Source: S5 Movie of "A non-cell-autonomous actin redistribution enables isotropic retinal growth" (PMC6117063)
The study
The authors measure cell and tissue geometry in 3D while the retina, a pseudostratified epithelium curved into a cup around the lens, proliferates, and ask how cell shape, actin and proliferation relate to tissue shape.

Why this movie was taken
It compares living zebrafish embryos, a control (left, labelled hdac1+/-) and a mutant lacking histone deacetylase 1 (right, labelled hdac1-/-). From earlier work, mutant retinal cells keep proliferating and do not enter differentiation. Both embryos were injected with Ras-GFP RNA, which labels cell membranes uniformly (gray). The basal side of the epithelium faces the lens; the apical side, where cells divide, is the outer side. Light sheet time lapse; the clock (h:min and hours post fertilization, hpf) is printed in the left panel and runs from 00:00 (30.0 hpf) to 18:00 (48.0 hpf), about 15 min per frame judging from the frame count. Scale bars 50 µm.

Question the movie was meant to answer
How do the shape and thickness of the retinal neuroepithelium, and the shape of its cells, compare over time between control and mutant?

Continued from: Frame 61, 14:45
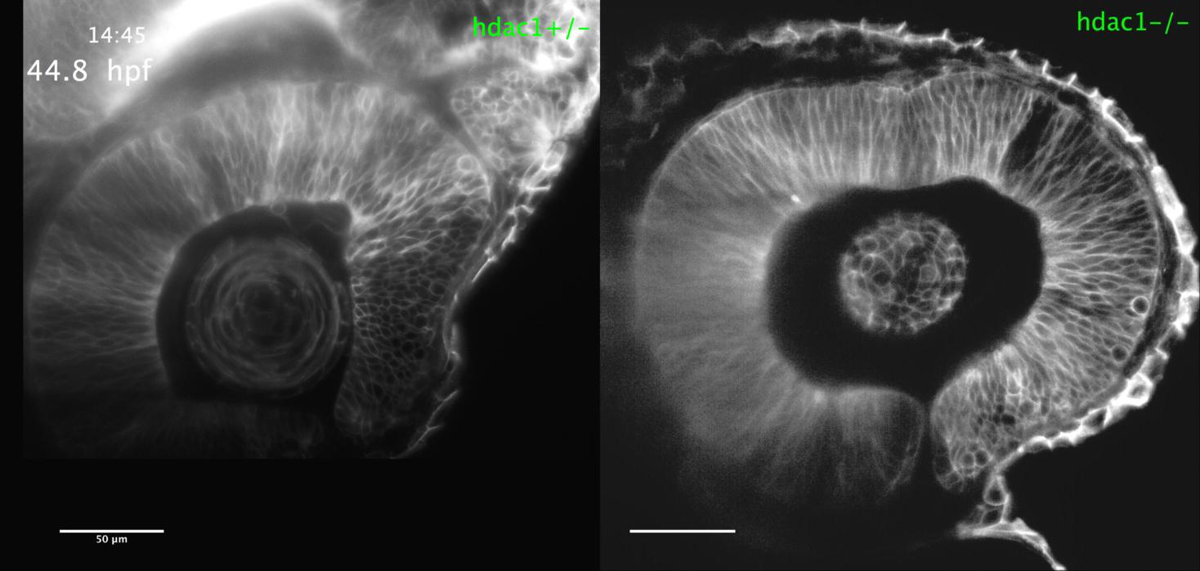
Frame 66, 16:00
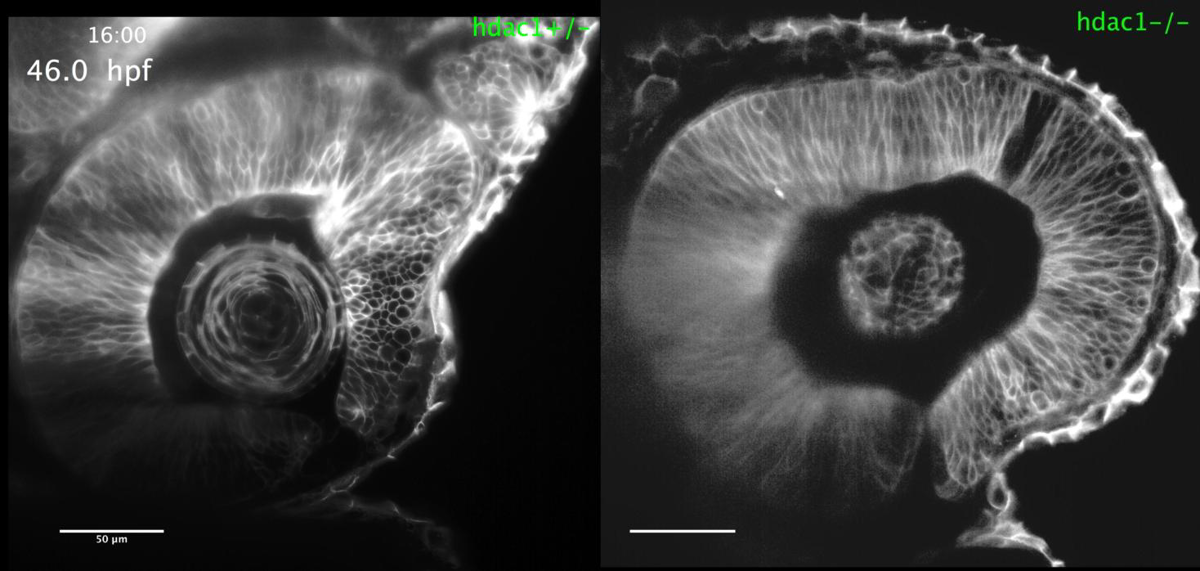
Mutant progenitors keep entering mitosis while their epithelium stays columnar. A rounded pair sits by the dorsal notch at 15:00, and other round cells are scattered along the dorsal apical surface by 15:15. Large ones in the fissure lip at 15:45 are no longer prominent by 16:00, while several line the nasal apical surface. The dorsal dip is barely evident at 16:00, so this activity still produces no lasting fold here. The poorly labelled dorsal wedge keeps roughly the same width (about 8–10 µm at mid-depth), as expected for a stable group of neighbouring cells that inherited little of the injected RNA.

In the control, nasal cells appear as a mosaic of polygonal and round profiles, most clearly from 15:45, when the signal also sharpens abruptly. This section probably cuts elongated cells across their long axes; it does not by itself show shortening or differentiation. Dorsal cells remain slender and radial, and no neuronal layer is distinct. Compared region by region, the dorsal layer is deeper in the control (about 59 µm) than in the mutant (about 50 µm), but on the temporal side both are near 62–65 µm. Whether the dorsal difference is real cell lengthening or oblique sectioning remains open.

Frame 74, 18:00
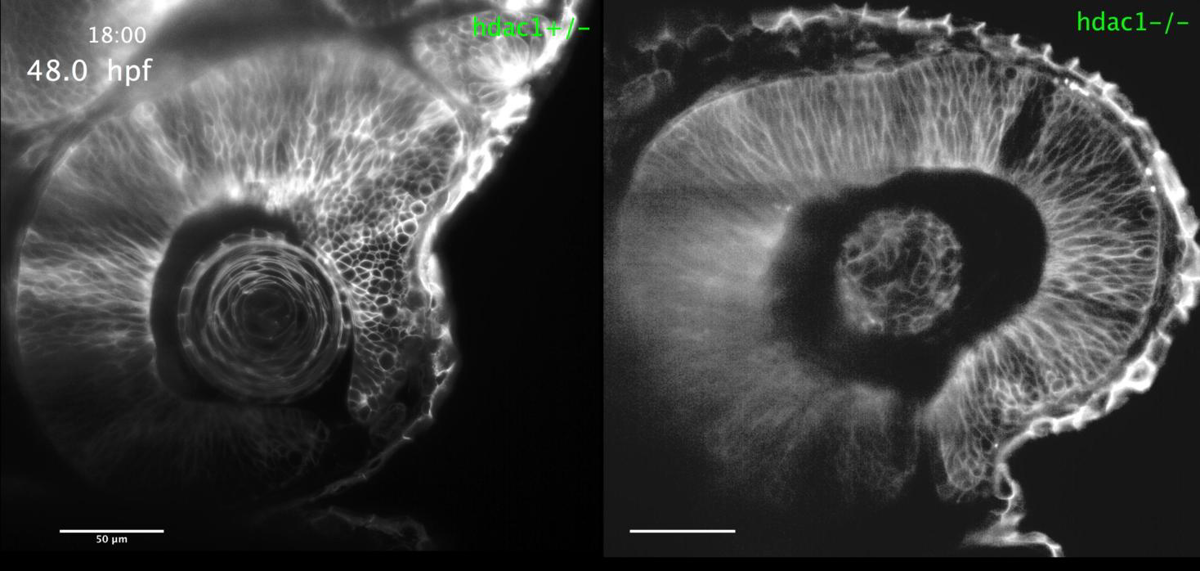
By 48 hpf the control retina is deeper than the mutant's in its dorsal part only. The control's dorsal layer is about 60–65 µm deep, against roughly 48–52 µm in the mutant, as would happen if control progenitors lengthen more as the eye grows. On the temporal side the control measures about 65 µm, much as it did at 34.5 hpf, and the mutant, though blurred, is at least as deep (60 µm or more). The mutant is not static either: since 34.5 hpf its dorsal layer has gained about 5 µm and its nasal layer, now about 56 µm, a similar amount. Plane jumps in both embryos keep these trends tentative, and the control's nasal side is cut too obliquely to compare.

Mutant cells are still slender, mostly straight and radial, and no lasting fold has formed. Many apical round cells are present at 16:15 but few by 18:00. Mitoses may have paused or left this section; one plane cannot show slower proliferation. Small bright bodies accumulate outside the dorsal and nasal apical surface from about 16:45, perhaps cell debris or early pigment cells.

In the control, the polygonal mosaic spreads dorsally as the lens–retina gap there closes, probably because the plane cuts more cells crosswise. Round cells at its apical edge at 18:00 suggest continuing division. No neuronal layer is distinct.

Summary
The retinal neuroepithelium is a pseudostratified layer of progenitors that span from a basal attachment facing the lens to the apical surface, where cells round up and divide. Daughters must then fit in through more surface, a deeper layer or narrower cells. At 00:00 both retinas are cups of slender radial cells; the control layer is 47–53 µm deep, while the mutant's is cut obliquely and comparable only after about 02:00. Round apical cells, probably mitotic, come and go within 15–30 min in both embryos (for example 00:15–00:45 in the control and 09:15–09:30 in the mutant), without disrupting the layer.

The mutant keeps a shallow dorsal apical notch that pinches into a cleft around rounded cells at about 02:00, 05:15–06:00, 07:15 and 09:00, relaxes each time, and is barely evident at 16:00. The mutant cup section widens from roughly 200 to 265 µm. The control section widens from about 180 to 210 µm by 04:30, after which its edges cannot be followed reliably. Neither retina shows distinct neuronal layers; suggested control neurons at 13:30 remained unproven. Plane jumps (control 05:00, 08:15 and 11:00; mutant 14:15) limit all trends.

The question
The movie answers this partly. Dorsally, control depth goes from about 50 µm to 60–65 µm by 18:00, with part of the gain at the 11:00 jump, and mutant depth from about 45 µm at 04:30 to 50 µm. Temporally, the control is already near 65 µm at 04:30 and stays there, and the mutant reaches a similar, blurred 60 µm or more. The nasal mutant layer deepens from about 50 to 56 µm; the control there is cut crosswise. So control cells may lengthen more dorsally, and mutant tissue expands clearly in section with modest thickening, but a general failure to thicken is not shown. Mutant cells stay slender and mostly straight (04:45, 09:30, 18:00), apart from bending beside the brief clefts, and folding is local and transient. A second mutant embryo filmed in this study becomes more distorted over 24 hours, so outcomes vary. One embryo per genotype and shifting planes cannot establish the difference; whole-retina 3D measurements of several embryos could.

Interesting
1. The mutant's lens and retina become mismatched. Its basal cavity widens from about 114 µm at 04:30 to 135 µm at 18:00, while its lens section stays near 68–70 µm until 14:00 and drops to about 58 µm after the plane jump. The control lens section grows from about 53 to 78 µm with concentric fibre arcs. Mutant lens growth may be impaired, or the retina may expand away from it. Confidence is low to moderate because of drift; lens volumes and lens transplants between genotypes would test it.

2. The same dorsal spot folds repeatedly, each time with rounded cells at its base, and relaxes after they go. Mitotic rounding may briefly exaggerate a standing weak spot. Confidence is moderate for the association and low for the cause; following it in 3D while blocking division, or ablating the rounded cell, would test this.

3. Swollen round bodies, about 10–13 µm across, lie away from the apical surface in the mutant at 00:00–03:00, 08:30–09:15 and 13:00–14:00, too long for the mitotic rounding seen here, and small bright bodies gather outside the apical surface from 16:45. Some cells may be dying. In other hdac1 mutants apoptosis was not raised at 2 days (PMC6031359), although dying retinal cells are reported at 3 days (PMC8553407), so confidence is low. Small round profiles in the control at 06:00–07:30 could be dying cells too. An Annexin V reporter, caspase staining and a pigment-cell marker would distinguish death from early pigment cells.

